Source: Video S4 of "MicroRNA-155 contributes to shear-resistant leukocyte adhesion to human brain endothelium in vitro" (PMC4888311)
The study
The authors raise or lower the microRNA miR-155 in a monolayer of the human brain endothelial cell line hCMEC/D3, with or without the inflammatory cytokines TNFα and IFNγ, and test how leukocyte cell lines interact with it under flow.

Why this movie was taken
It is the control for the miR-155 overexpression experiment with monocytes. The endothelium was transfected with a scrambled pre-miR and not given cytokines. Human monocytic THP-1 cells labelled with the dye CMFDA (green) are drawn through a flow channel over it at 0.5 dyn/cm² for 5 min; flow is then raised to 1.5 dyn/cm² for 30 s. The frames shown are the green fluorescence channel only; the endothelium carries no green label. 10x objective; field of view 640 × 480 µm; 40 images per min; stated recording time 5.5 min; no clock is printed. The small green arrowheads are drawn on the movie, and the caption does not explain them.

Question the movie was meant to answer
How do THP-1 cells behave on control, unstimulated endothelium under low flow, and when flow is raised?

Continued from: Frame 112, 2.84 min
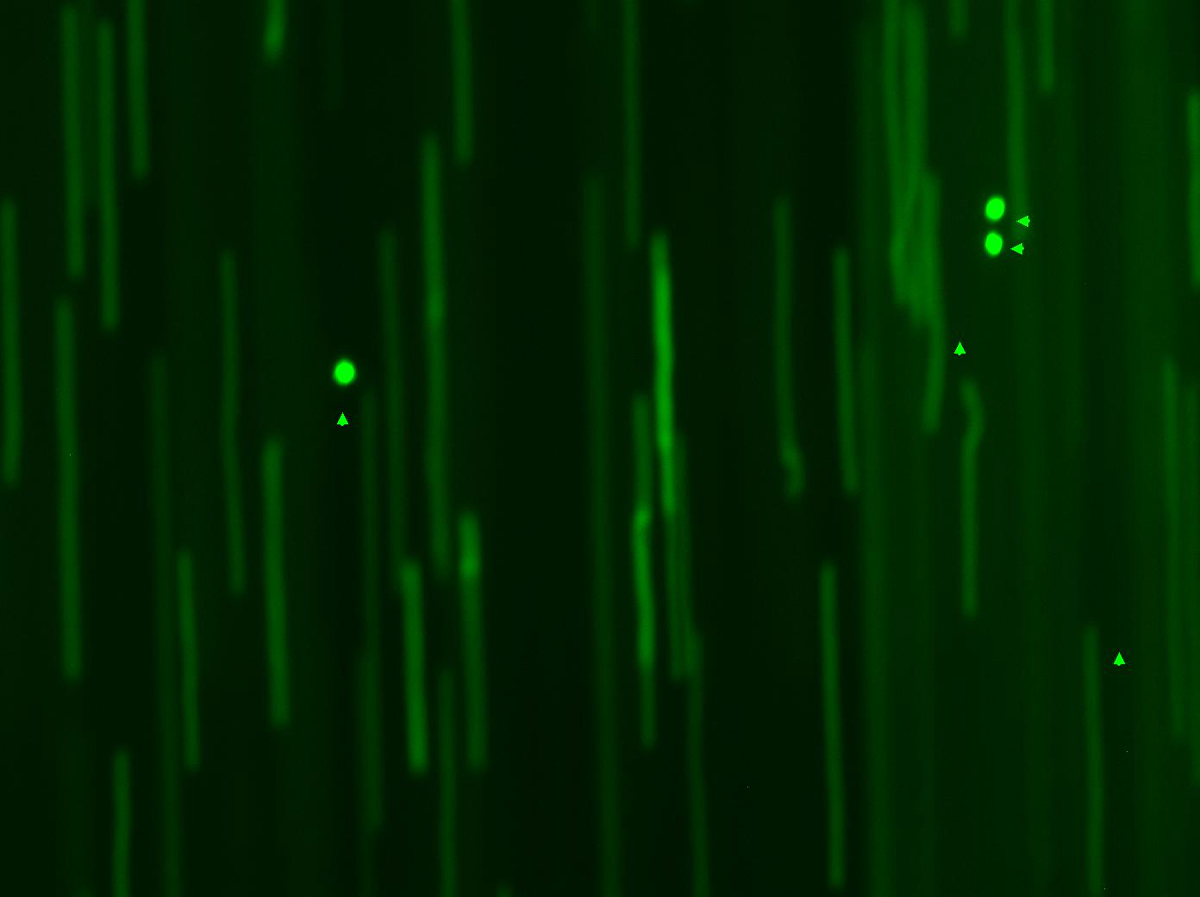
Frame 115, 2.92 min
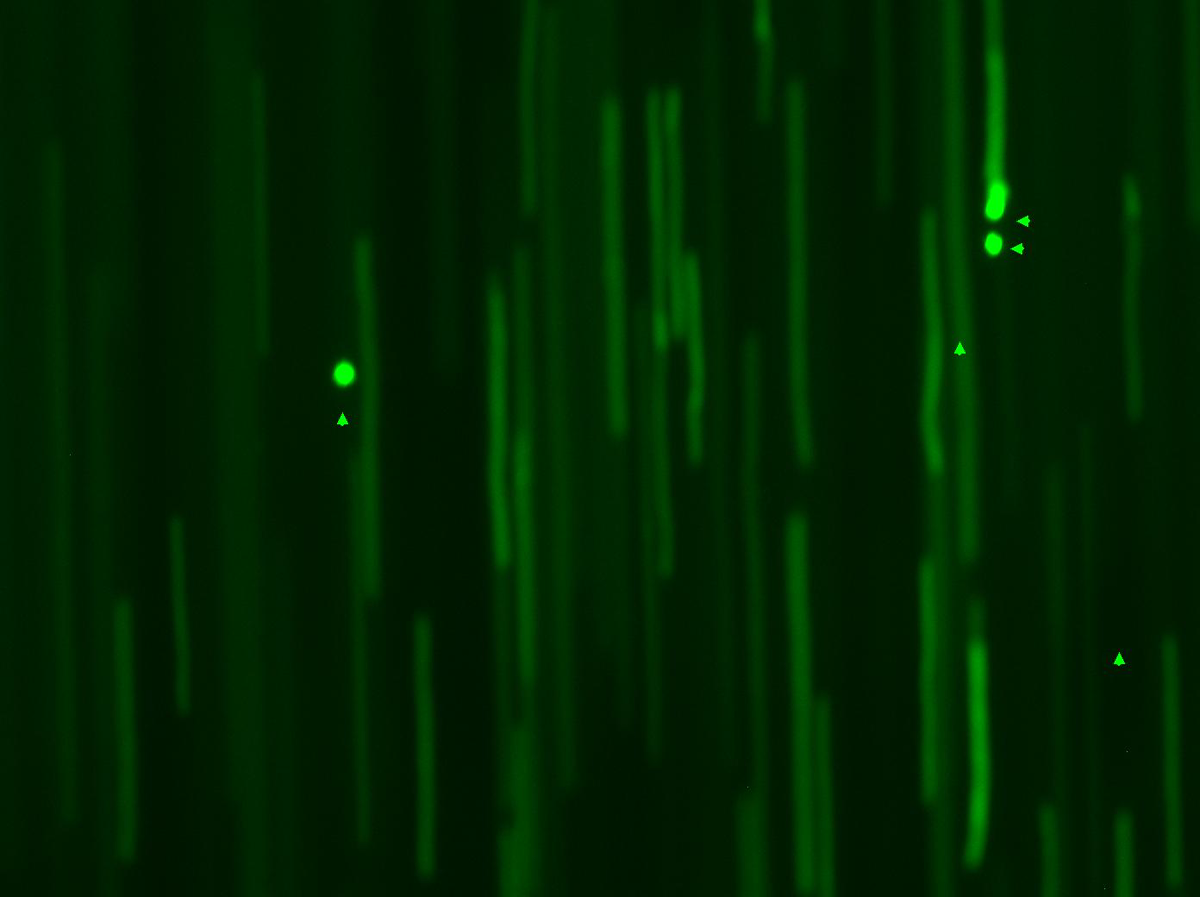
The three captured monocytes are holding against the flow, and the pair has become an obstacle that briefly catches others. The two paired THP-1 cells and the one by the lone arrowhead stay within about 1 µm of their positions, so their bonds still balance the drag at 0.5 dyn/cm².

At 2.87 min a monocyte's track passed alongside the pair without the cell being retained. By 2.92 min a bright track ends at the pair's upstream member, whose spot has lengthened from about 13 to 21 µm. An arriving monocyte has most likely run into it, since stretching of the arrested cell itself would not leave the incoming track. This resembles the failed pause near 2.61 min. In other systems, PSGL-1 on one leukocyte and L-selectin on another can support such secondary capture, but simple obstruction or a shared sticky patch would look the same. One image cannot show whether this cell will stay, so the arrested count remains three.

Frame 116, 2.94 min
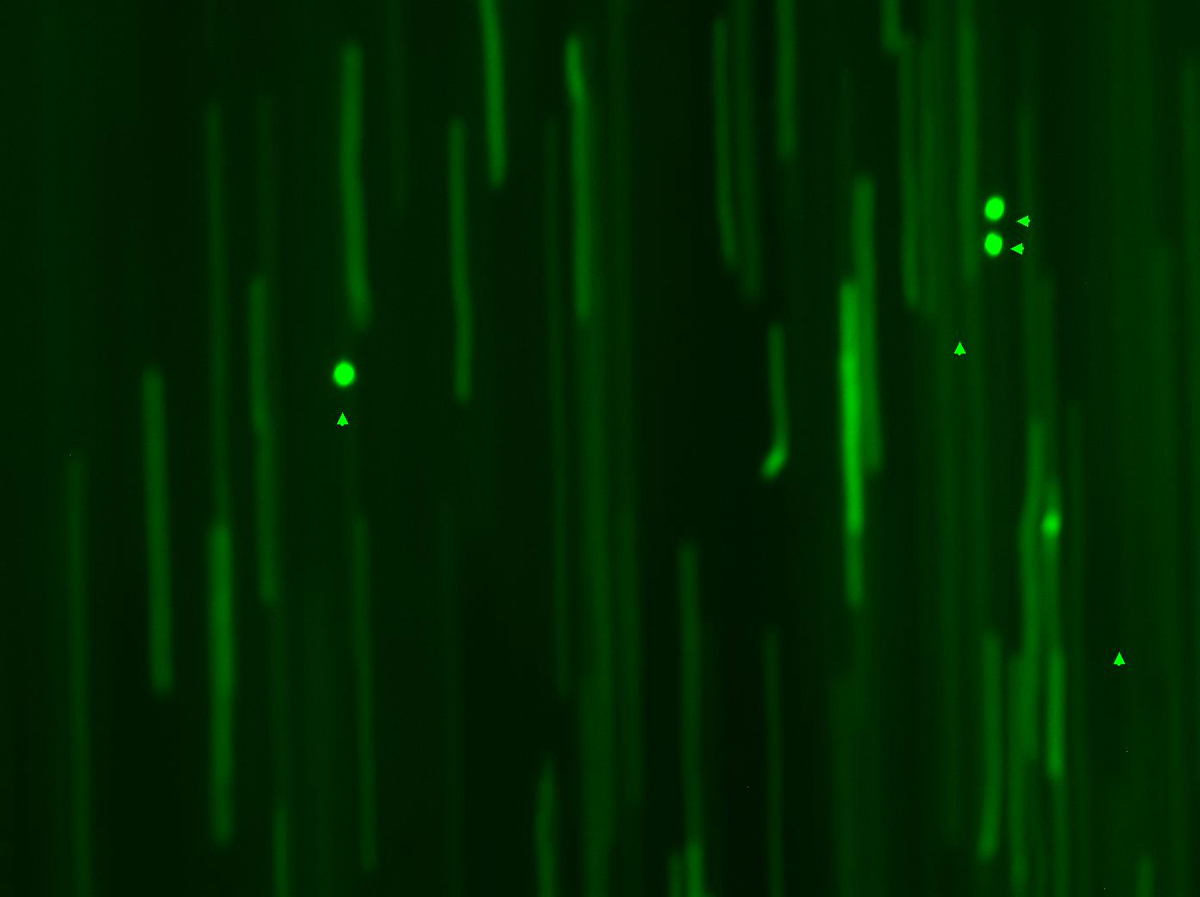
The captured pair failed to keep the monocyte that ran into it: within one 1.5 s interval the upstream member is again a single compact cell of about 13 µm, with no third cell attached. This confirms that the earlier lengthening came from an arriving cell. The collision did not dislodge either paired monocyte, and the lower one shifted by under 1 µm, so their bonds to the endothelium outlast contacts between monocytes, which here look more like obstruction than lasting secondary capture.

Elsewhere, the endothelium is making new but unproven contacts. One mid-field THP-1 cell's track is only about 80 µm long, then veers about 10 µm sideways and brightens at its downstream end, so the cell was slowing as the exposure ended, probably against a raised part of the monolayer or on first bonds. Upstream of the lowest arrowhead, another leaves a bright spot within its track, suggesting a brief tether followed by release. Neither counts as arrest yet; three cells remain held.

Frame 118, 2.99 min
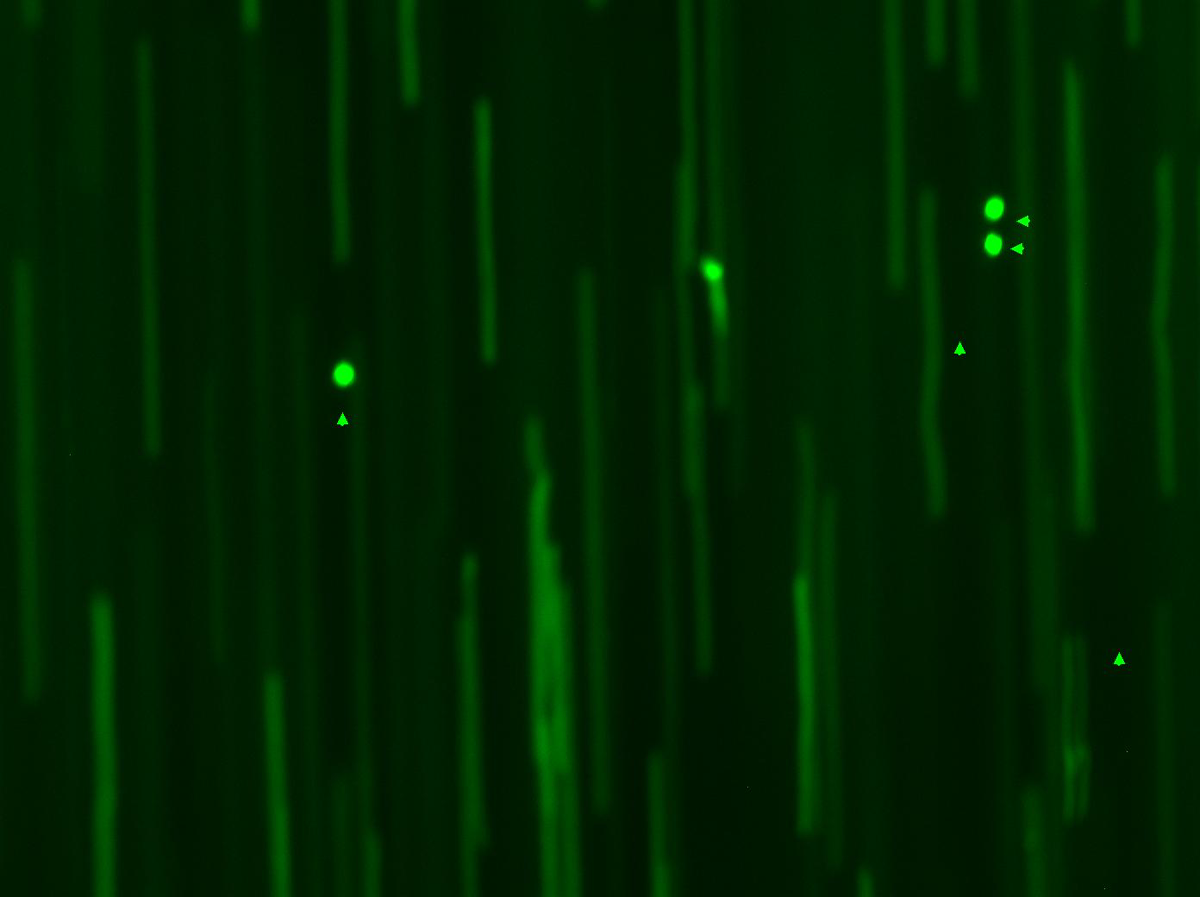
The unstimulated endothelium is still making weak contacts that fail, while its three firmly arrested monocytes stay put. Both tentative contacts from 2.94 min were gone one image later: the mid-field THP-1 cell that veered and slowed, and the one that left a spot upstream of the lowest arrowhead.

By 2.99 min another monocyte has a compact bright spot mid-field, with a tail running about 30 µm downstream and then fading. Cells have been moving in that direction, so this cell probably paused and was released within the same exposure, leaving slowly before speeding up as its last bonds broke. A faint track leading into the spot may be its arrival, or another cell's.

The pair and the lone monocyte moved by less than about 1 µm, although a track ran up to the lone cell at 2.97 min. Several closely bundled tracks also suggest monocytes travelling in small groups, none retained here. Brief tethering thus remains commoner than arrest.

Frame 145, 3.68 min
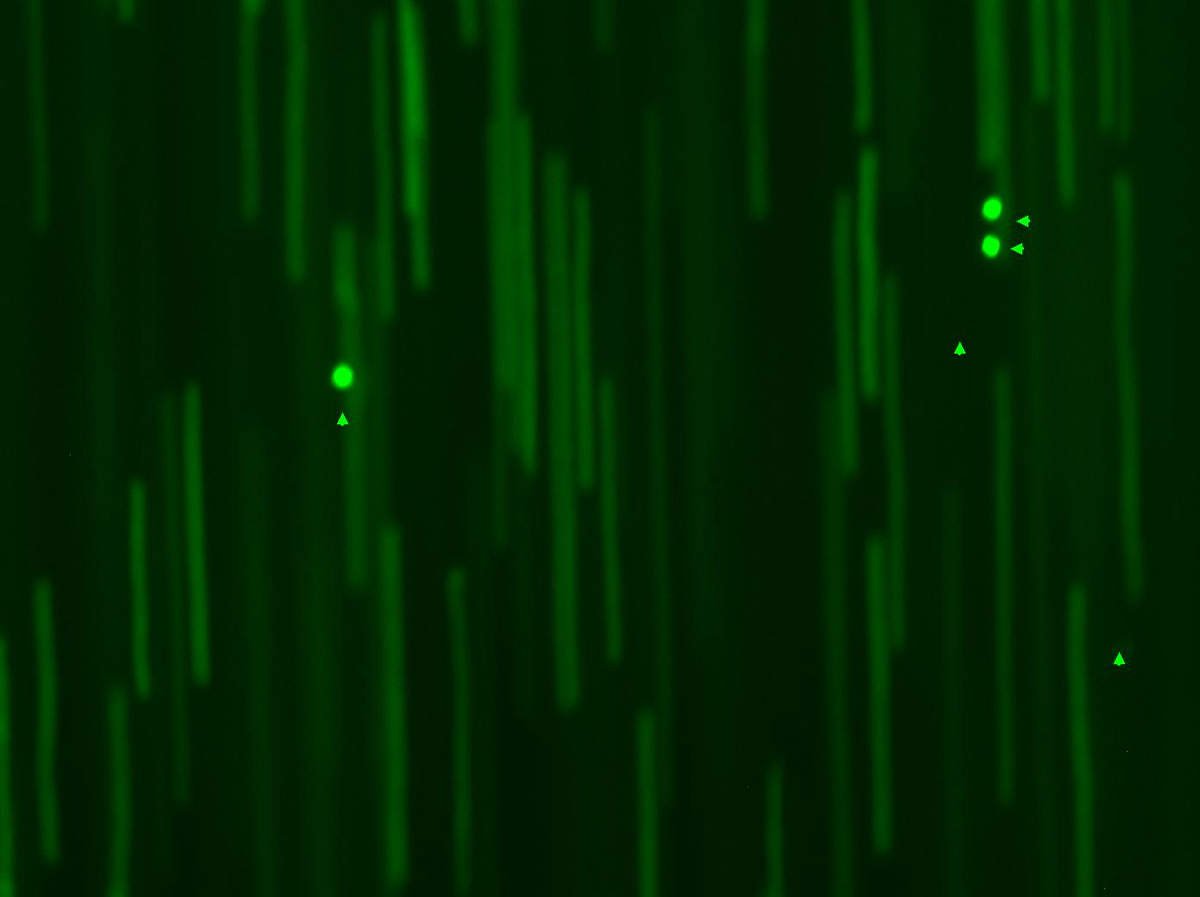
The endothelium has kept its three captured monocytes but gained no lasting ones. The pair and the lone THP-1 cell move by only about 1–1.5 µm in 41 s, so their bonds have now balanced the drag for at least a minute. They stay compact, with no clear spreading or crawling. They are probably arrested without yet having polarised to migrate, although the dye shows cell outline, not integrin state.

The best new contact failed. Between the lone monocyte and the pair, a THP-1 cell had slowed to a 40 µm track at 3.20 min, was compact at 3.22, and moved only about 2 µm by 3.25. It was gone by 3.27. It therefore held for about one image interval, with bonds probably too few or too short-lived to last. Briefer stops were scattered elsewhere, each lasting one image: single compact cells at 3.02 and 3.10 min, and two in one lane at 3.50. Visitors also stuck against the pair at 3.17 and 3.50 min and were lost within one image, without dislodging either member.

By 3.68 min a track runs past the lone monocyte without displacing it. Passing tracks remain roughly 100–300 µm long, with no sign yet of the flow step. Despite continuing supply, stable capture has stalled at three.

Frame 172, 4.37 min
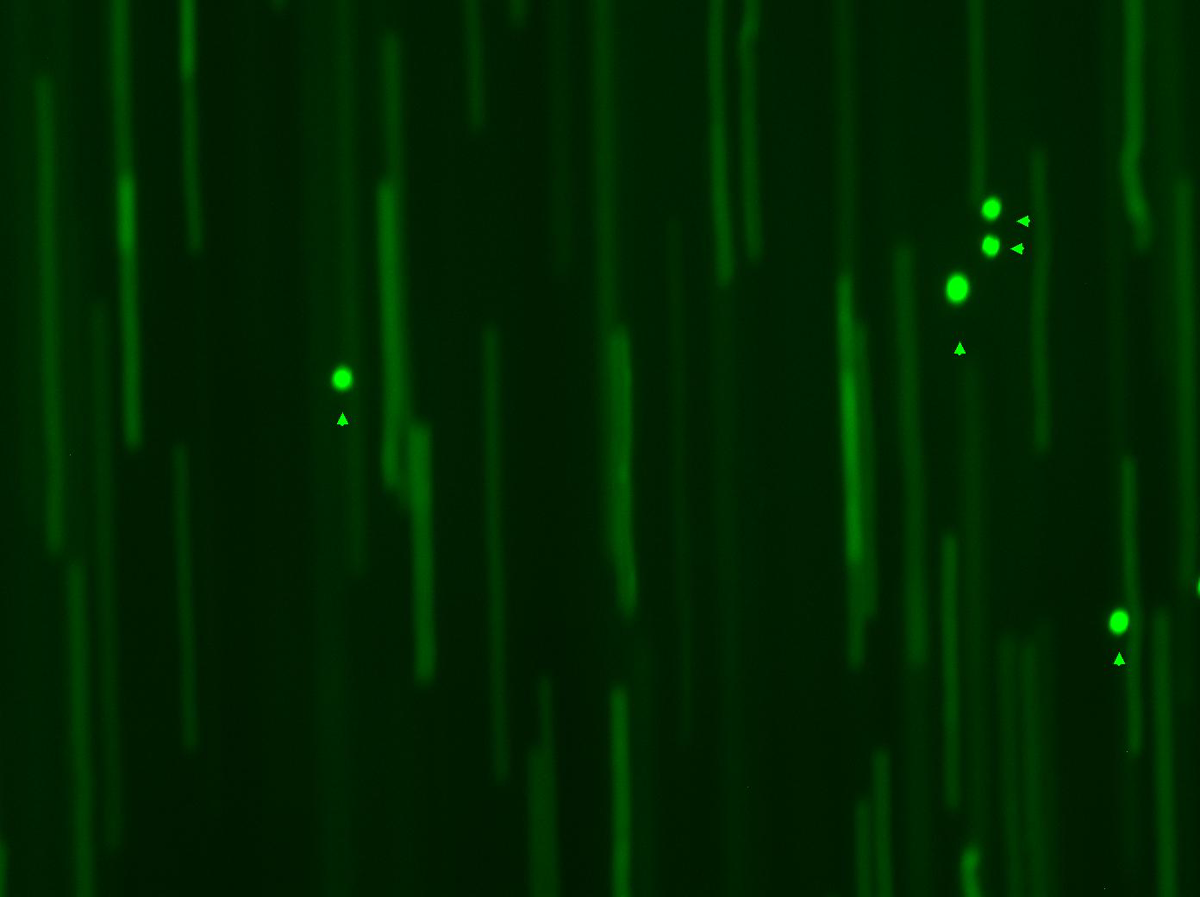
Firm capture has resumed on the unstimulated endothelium, so the stall at three was only a pause in a slow, sporadic process. A THP-1 cell stopped beside the lowest arrowhead by 4.09 min, settled about 2 µm, and has since held. Another, only partly in view at the field edge, has stayed put since 4.04 min. With the pair and the lone monocyte, five cells are now held.

Failed tethers continued. One monocyte stopped alone at 3.71 min, and another wedged between the paired cells at 3.76; each was gone one image later. Just downstream of the pair, a compact cell at 4.02 min slipped about 7 µm by 4.04, with a tail leading downstream, and was gone by 4.07. By 4.37 min a compact cell sits in the same lane, about 18 µm upstream of where that one let go; one image cannot show whether it will stay.

Roughly 55–65 µm farther downstream, tracks still kink at the site noted before, at 4.07, 4.14 and 4.30–4.35 min. The kink predates every arrest, so the pair did not create it; a fixed bump is more likely, and it has turned cells aside without holding them. Most monocytes still drift past without stopping, consistent with sparse endothelial ligands.

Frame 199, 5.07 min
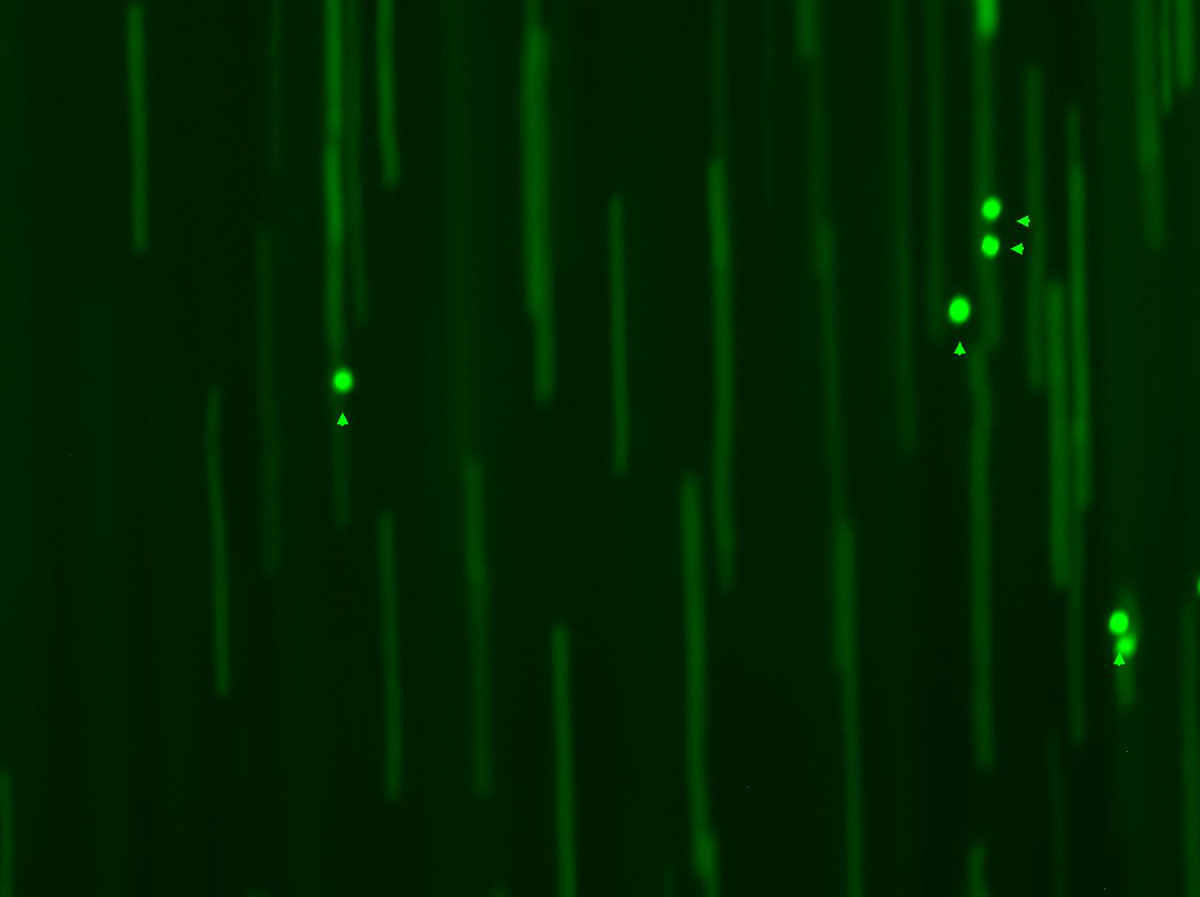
The endothelium has turned another slow contact into firm arrest. The THP-1 cell just downstream of the pair crept about 9 µm between 4.37 and 4.50 min (roughly 1 µm/s), advanced only 1–2 µm more by about 4.7 min, and has held since. This gradual braking fits bonds accumulating until they balance the drag, probably integrins on sparse basal ligands, though the dye cannot show which. The earlier five have shifted by no more than about 1–2 µm, so six cells are held, counting the one at the field edge. Every arrowhead now has a captured monocyte beside it, so they probably mark the cells that arrest.

Weak contacts continue. One compact monocyte appears at 4.83 min lower in the field but is gone by 4.96. At 5.07 min another sits against the downstream side of the cell by the lowest arrowhead, with a faint tail downstream, so it may already be releasing. Passing tracks remain about 130–220 µm long, so the flow step is not yet evident.

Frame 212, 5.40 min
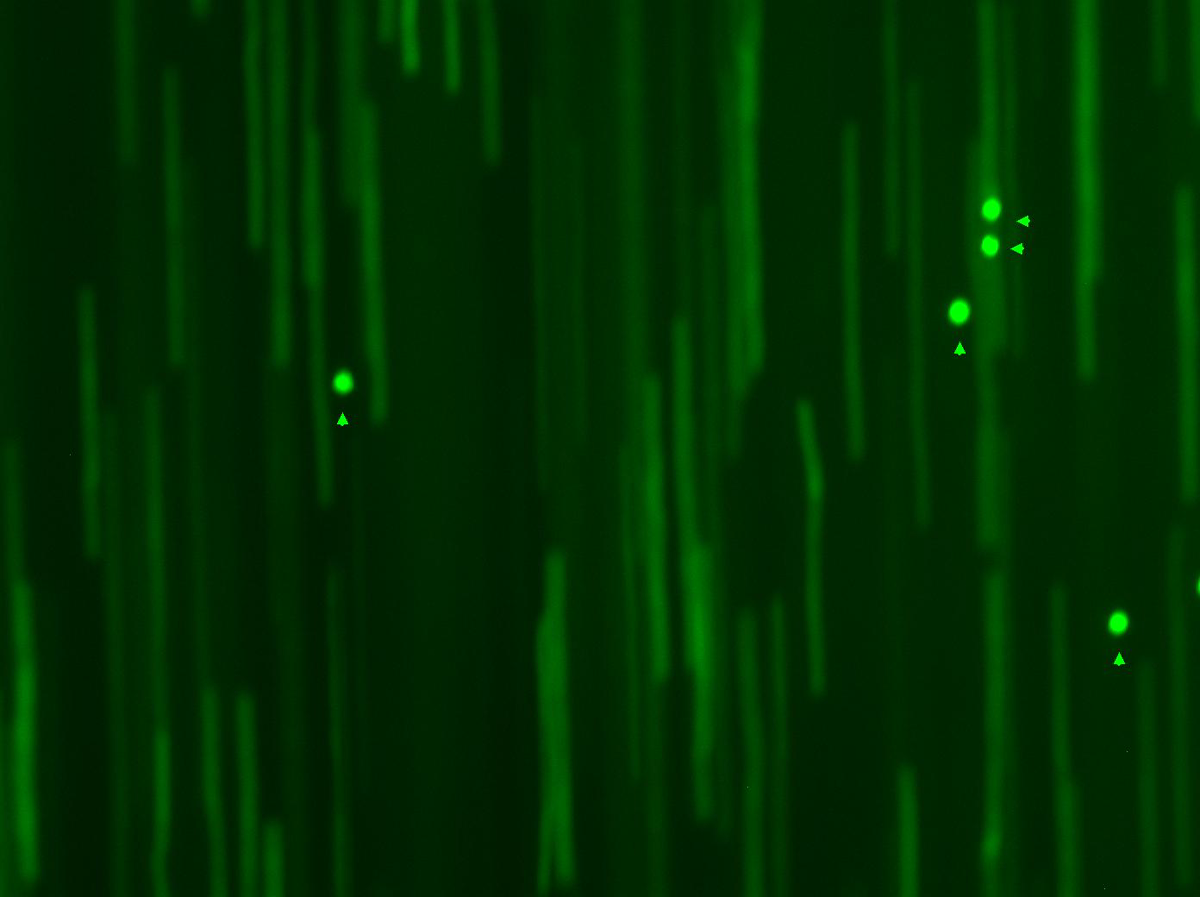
Flow itself faltered here, and the endothelium's bonds outlasted the disturbance. At 5.35 min roughly 50 passing THP-1 cells appear almost at once as compact spots, including blurred ones too high to touch the wall, so adhesion cannot be the cause. Most have tails leading downstream, as if they hung nearly still and then restarted. At 5.37 min nearly all are trains of beads, so flow came back in pulses. Companion recordings show a similar jolt at the same stage, which points to the pump being reset. By 5.40 min the cells are streaming again and none has become a new arrest, so a brief slowdown was not enough for firm capture.

All six held monocytes stay within about 1–2 µm, but they have not met the higher load: many tracks remain about 140–180 µm long, not the threefold lengthening expected at 1.5 dyn/cm². The held cells are no dimmer, so a shorter exposure is not hiding it.

Basal tethers kept failing: the cell against the lowest captured monocyte left by 5.12 min. Another, about 130 µm to the side of the lone monocyte, moved only about 1 µm from 5.22 to 5.24 min and was gone by 5.27.

